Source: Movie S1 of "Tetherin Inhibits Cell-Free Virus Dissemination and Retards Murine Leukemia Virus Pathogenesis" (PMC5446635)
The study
The authors use live imaging of cell monolayers, and transgenic mice, to test how tetherin, a membrane protein known to hold newly budded enveloped virions at the cell surface, affects the spread of vesicular stomatitis virus (VSV) and Moloney murine leukemia virus.

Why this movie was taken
It is one of two example movies of VSV spread in NIH 3T3 (mouse fibroblast line) monolayers. Cells were infected with VSV carrying GFP at a low dose (MOI 0.0001), so green marks infected cells; uninfected cells are not visible. An individual GFP-positive cell was centred in each field. Four panels: upper left, cells with no agar and no added tetherin; upper right, the same cells under an agar overlay, which blocks diffusion of virions through the medium; lower left, cells stably expressing mouse tetherin; lower right, cells stably expressing human tetherin. Images were taken every 10 min; the total is given as 2 days in the supplement and 24 to 40 h in the text. No clock or scale bar is printed, and the time of the first frame after infection is not stated.

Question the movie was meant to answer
How does infection spread through the monolayer over time, near to and far from the first infected cell, and does this differ between the four conditions?

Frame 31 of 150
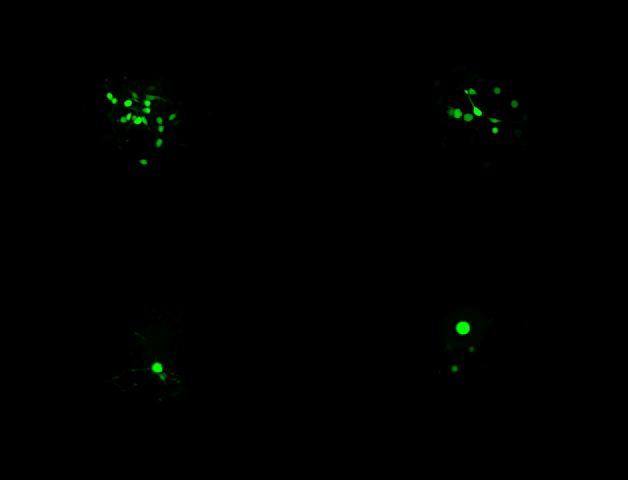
These NIH 3T3 fibroblasts are passing VSV from cell to cell, and the four fields have reached different stages. VSV enters by endocytosis, replicates in the cytoplasm and buds from the plasma membrane. GFP encoded by the virus reports viral gene expression, so a cell lights up only some hours after a virion enters, and the dark, uninfected monolayer around it is still the available host. Tetherin anchors one end in the cell membrane and the other in the budding envelope, holding virions on the producer cell. Agar instead leaves release intact but limits drift through the medium, so the comparison can separate local transfer from distant seeding.

All four founders lit up within about 40 minutes of each other. Five hours in, cells without added tetherin form a compact focus of some twenty infected cells, and those under agar a looser group of roughly ten, with fainter neighbours. The mouse-tetherin field holds one intense, rounded cell with thin beaded processes, probably retraction strands left as VSV's matrix protein rounds the cell, and only dim signal nearby. The human-tetherin field has one very bright round cell and two weaker ones. Fewer infections with tetherin fits virion retention, and founder age cannot explain much of it.

Both tetherin founders have grown by joining neighbours. The mouse-tetherin one absorbs a crescent-shaped cell between about 2.5 and 4 h. The human-tetherin one abruptly turns from a compact bright cell into a dim, spread one at about 1 h, then rounds up at roughly three times its earlier area. That suggests fusion with unlit neighbours and dilution of GFP.

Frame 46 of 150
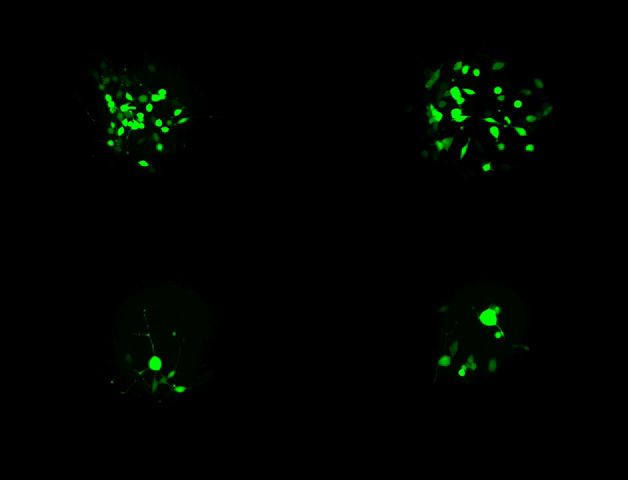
Infection is now passing into a new ring of neighbours, fastest under agar. There the focus grows in these 2.5 hours from about ten cells to well over thirty and covers more ground than the no-agar focus. Faint cells at its edge brighten over roughly two hours as viral genes are expressed, so they were probably infected before they became visible. Blocking diffusion clearly does not stop neighbour-to-neighbour spread. Without agar, the bright core mostly fills in, and a dim fringe appears late on one side, with no distant foci yet.

In the mouse-tetherin field the founder still dominates; one neighbour lights up early and a few more follow, consistent with slowed release. The human-tetherin field gains about eight cells, so spread there is delayed rather than blocked. Both founders keep taking in neighbours. Beside the mouse-tetherin founder a dim cell brightens over half an hour, touches it and is drawn in within 20 minutes, leaving a strand that looks like a new process; the founder's area rises by about 40%. The human-tetherin founder abruptly elongates as the dim cell on its flank disappears, and ends about half as large again. Joining of cytoplasm fits better than crawling, though no membrane marker shows it. The diffuse halo around each is probably glare, not infected cells.

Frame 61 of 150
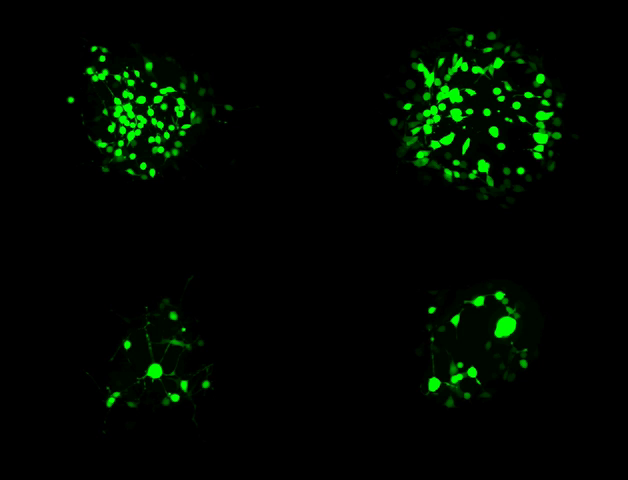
VSV is now running through repeated rounds of infection, and under agar it advances as a nearly even ring. Dim cells appear just beyond the edge, brighten over an hour or two, and more dim cells appear outside them, taking the focus to about a hundred cells. This fits each new producer infecting mainly its neighbours. Without agar the focus roughly doubles but stays compact; one cell lights up just outside it and a dim fringe extends on the opposite side, perhaps early drift of released virions, though no distant focus has formed.

Both tetherin fields now gain infected cells around their founders, about ten with mouse tetherin, so retention leaks or is overcome. One of these first glows as a dim, spread cell, then shrinks to a bright body trailing a thin strand, which supports cytoskeletal collapse in newly infected cells. Two bright neighbours run up against the human-tetherin founder and within about 20 minutes their outlines are gone, while the founder rounds up roughly half as large again. That is more than simple overlap would give and favours fusion.

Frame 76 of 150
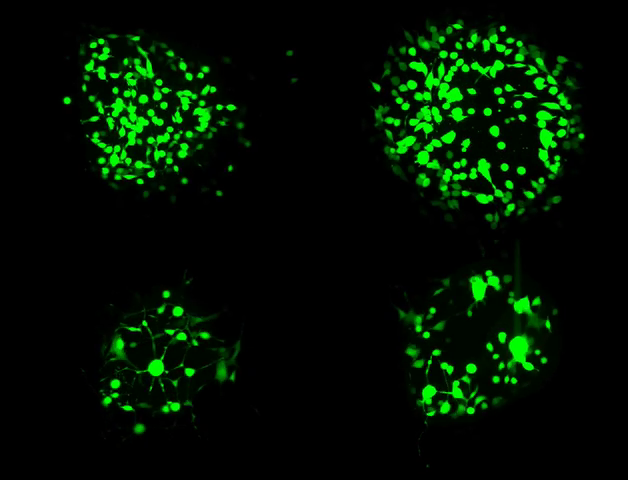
VSV now reaches cells beyond the contact range of the no-agar focus. One cell about ten cell widths past its edge becomes faintly GFP-positive about an hour into this interval, and a second lights up nearby some 40 minutes later. Other isolated cells brighten between them and the focus. All lie on the side of the earlier dim fringe, so released virions were probably carried that way by fluid and landed hours before GFP showed, although late expression from the original inoculum remains possible. Under agar, which should block this route, the focus still adds dim cells at its rim but none further than two or three cell widths out.

Both tetherin fields roughly double, almost entirely locally. The exception is one mouse-tetherin cell that lights up about four cell widths below the focus within the first hour and stays round, so a virion may have escaped, though it went less than half as far. Around the mouse-tetherin founder, processes now form a radial network reaching towards its neighbours, possibly retracted strands or contacts. In the human-tetherin field, two bright neighbours join as one elongated body, then round up within an hour. That is suggestive of fusion by VSV G, but contraction of adhering cells could look the same.

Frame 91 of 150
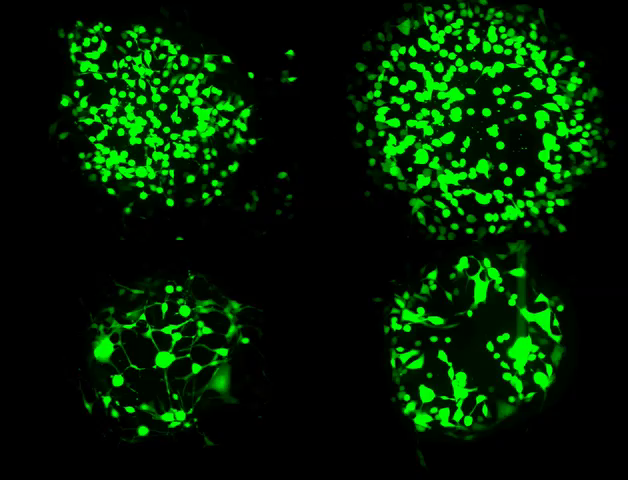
VSV is now seeding new infection centres without agar. The two distant cells seen earlier brighten and gain close GFP-positive neighbours. A second outlying group appears from about an hour into the interval, and a lone cell lights up beyond another edge of the focus. The latter suggests more than a single drift direction. Free virions remain the simplest source, although late expression from the inoculum is possible. Under agar the ring keeps widening to the field's limits with no clear distant foci, while the oldest infected cells at its centre remain sparse and rounded, probably from cytopathic loss.

Both tetherin foci also grow mainly at their margins, as expected if few virions get away, and the mouse-tetherin network thickens as more cells join it. Its isolated cell gains no obvious cluster while the margin comes closer. One faint cell appears two to three cell widths beyond the human-tetherin margin about 90 minutes in. With human tetherin, a bright body beside a dim, spread cell becomes one large cell within half an hour, and its GFP evens out over the next hour. Such mixing strengthens the case for fusion, though no membrane marker confirms it. Other bright cells draw together, so contraction also contributes.

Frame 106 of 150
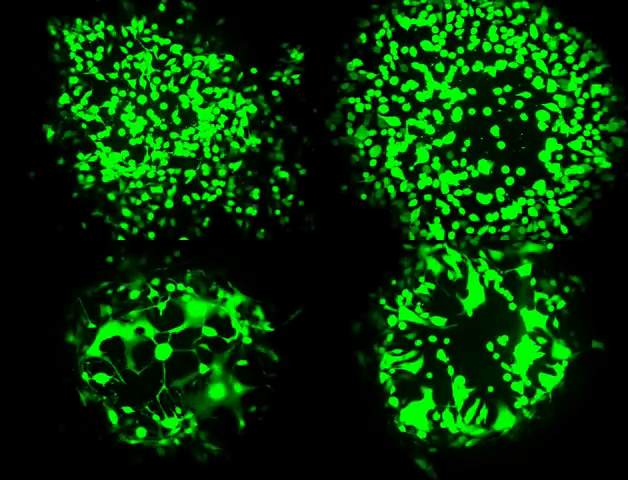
VSV's secondary centres without agar now amplify locally and begin to join the main focus. The outlying pair has become a clump of about ten GFP-positive cells, while the other group spreads until little gap remains, and new faint cells appear beyond other edges. Released virus thus seeds at a distance, then each centre spreads through its neighbours. Under agar the ring simply widens, leaving its rounded, sparse centre almost unchanged.

Tetherin-expressing cells still pass virus mainly across the margin, but in the last 20 minutes the human-tetherin field gains a cell lighting up clearly outside it. A thin process from the margin had been pointing at that spot for about an hour, so transfer along a contact is as likely as escape of a free virion. Faint cells also emerge just beyond the mouse-tetherin rim.

Infected cells in both tetherin fields increasingly form large shared-looking bodies. With mouse tetherin, a bright round mass spreads into a crescent within about 80 minutes, engulfing strands of the network; with human tetherin, a cluster merges into one lobed mass. Fusion by VSV G is plausible, but piled-up or out-of-focus cells could contribute.

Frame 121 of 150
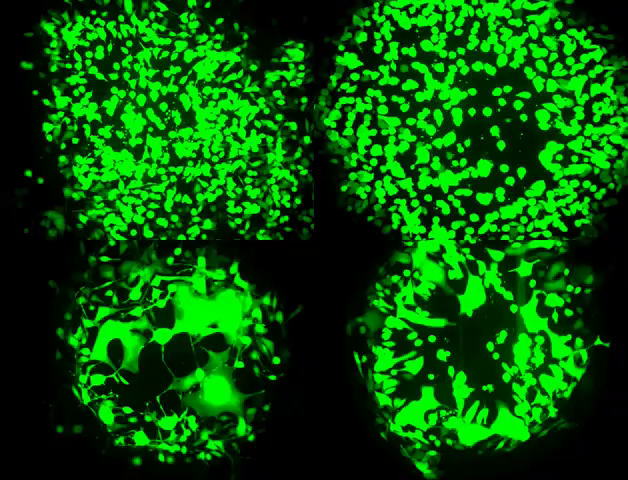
VSV without agar has now turned its scattered seeds into near-continuous infection. The main focus absorbs one outlying group and closes on the other, while isolated cells and a faint cluster become GFP-positive beyond the opposite edge. Seeding on both sides fits release into the medium better than a single drift path. Under agar, the ring still advances only at its rim, but it now nearly fills the field, so distant seeding there could no longer be recognised.

Mouse-tetherin cells build a broad bright sheet from what was a small mass, probably by fusion, though bright out-of-focus cells could exaggerate its size. The founder loses its round shape and some radial strands as the gaps between them join, suggesting that strands break or retract under tension. A few separate cells light up up to about four cell widths beyond the rim, so retention is incomplete.

With human tetherin, the mass around the founder begins to break up. Its edge turns granular, and within about half an hour a strip of small fragments separates from a smooth remainder. Many fragments are smaller than a whole cell, which fits blebbing of a dying, possibly fused, mass at least as well as loosening of a cluster. Below it, other bodies merge. The outlying cell keeps its process to the margin but gains no clear secondary cluster.

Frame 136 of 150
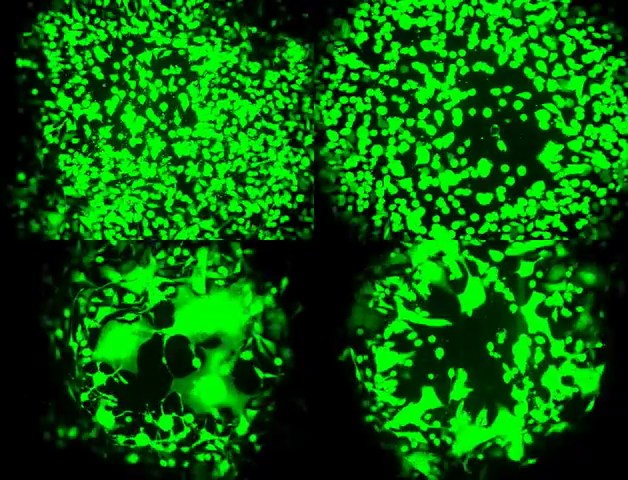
VSV without agar is finishing off the gaps it left by seeding at a distance: the focus fuses with the last large outlying group, and the isolated cells and faint cluster beyond the opposite edge brighten and gain many GFP-positive neighbours. Under agar the rim creeps into the last corners of the field, which leaves no room to test for distant foci. Near its centre, one old infected cell turns late in the interval from a solid bright body into a hollow outline, probably losing its cytoplasmic GFP as its membrane fails.

In mouse-tetherin cells, the bright crescent closes around its central hole within about 80 minutes, and the cell body at the strand hub shrinks to a thin junction. Fusion by VSV G could build such sheets, but their increasingly blurred edges suggest raised, out-of-focus material as well. More cells light up around the rim.

The human-tetherin margin now reaches the outlying cell from the side, where a large sheet-like body appears within half an hour. The outlying cell itself has thinned to a smaller remnant, still tied to the margin by its process, without having built a clear centre of its own. However it was infected, it contributed little to spread here.

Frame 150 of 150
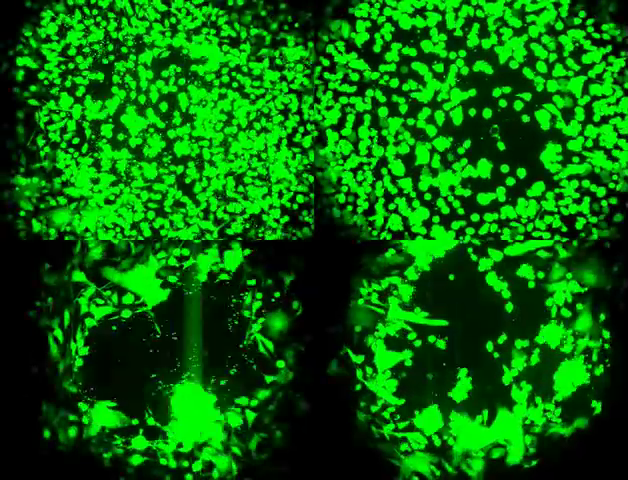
Infected cells in the mouse-tetherin field lose their grip on the dish. The bright bodies hold for about 50 minutes, then the former crescent comes loose and is hauled across the strand hub into the broad sheet within about 30 minutes. Some 40 minutes later the sheet itself lets go and within about 20 minutes collapses into a single compact mass at the lower margin, leaving specks that are probably torn adhesions and cell fragments. Such a coordinated recoil shows that the bodies were mechanically linked, partly through the strands, and under tension, so the sheet's size was not just out-of-focus glare. A syncytium or tightly adhering cells would both behave this way.

Human-tetherin cells also pull back from the centre, the largest step taking only ten minutes, and several smooth bodies become knobbly. Rounded units could be adhering cells drawing together or blebs on a dying syncytium, so this does not settle the question of fusion. These cleared centres reflect cytopathic detachment, so GFP area now underestimates past spread.

Without agar, infection fills more of the margin while fine debris accumulates among the older cells. Under agar little changes, in a field already filled. Only the no-agar, tetherin-free field has shown clear distant seeding followed by local amplification.

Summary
VSV enters a fibroblast, replicates in its cytoplasm and buds from its surface. GFP reports viral gene expression, so it appears hours after entry. Tetherin is known to hold budded virions on the producer cell, while agar limits their drift.

The four founders lit up within about 40 minutes of each other. At about 5 h of movie time, cells without added tetherin had a compact focus and those under agar a looser group, while both tetherin fields had only one to three bright cells. By 10 h, the agar focus was a widening ring of about a hundred cells, and the tetherin foci had begun to grow. Without agar, isolated distant cells appeared by about 12 h, gained infected neighbours by 15 h and were merging with the main focus by 20 h. Under agar, infection advanced only at the rim.

Tetherin foci kept expanding, mainly at their margins. By 25 h their centres had largely cleared as infected cells pulled together or detached, probably through cytopathic damage.

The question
The movie answers partly. Nearby, infection spread from cell to neighbour in all four conditions. From 7.5 to 15 h the foci widened by about 1.1 (no agar), 1.6 (agar), 1.0 (mouse tetherin) and 1.4 (human tetherin) cell widths per hour, so neither agar nor tetherin clearly slowed the local front. Far away, only the no-agar, tetherin-free field made clear secondary centres (frames 76–121), starting about ten cell widths out, which fits release into the medium. Outlying cells stayed within about four cell widths of the tetherin foci and three of the later agar focus. The tetherin fields had ample free space, whereas the agar focus left little after about 15 h. This supports tetherin restricting distant more than local spread; in other work, tetherin reduced but did not abolish VSV spread (PMC5720808).

The study's second VSV movie repeats the distant seeding without agar only, and the fastest front under agar. It does not repeat the early lag with tetherin: there the mouse-tetherin focus had more cells at 5 h than the no-agar focus. With two fields per condition and no visible virions, mouse–human differences cannot be settled.

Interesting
1. Tetherin-field founders swallowed neighbours from the first hours, and one dimmed as it spread and re-formed larger; later, mouse-tetherin cells built a sheet that recoiled into one mass. Fusion by VSV G is likely but unproven. G normally needs mild acid to fuse cells, then acts within minutes (PMC6045571), so the medium may have acidified. Mixed cells with different membrane and nuclear labels, with pH buffering or G-blocking antibody, would test it.

2. Large bodies and cleared centres were most striking in the tetherin lines, and recur in the second movie, whereas rounded cells elsewhere largely stayed put. Retained virions might bridge or fuse neighbours, or the cell lines may adhere differently. This is a guess. Electron microscopy, and tetherin mutants that cannot hold virions, would separate these.

3. The agar focus was wider but sparser than its no-agar counterpart, although its founder lit up half an hour later, so founder age is not the reason. Agar might concentrate virions near the monolayer, or cell density might differ; GFP-negative gaps could be lost or uninfected cells. The pattern is clear, its cause uncertain. Replicate foci with nuclear and death stains would test it.

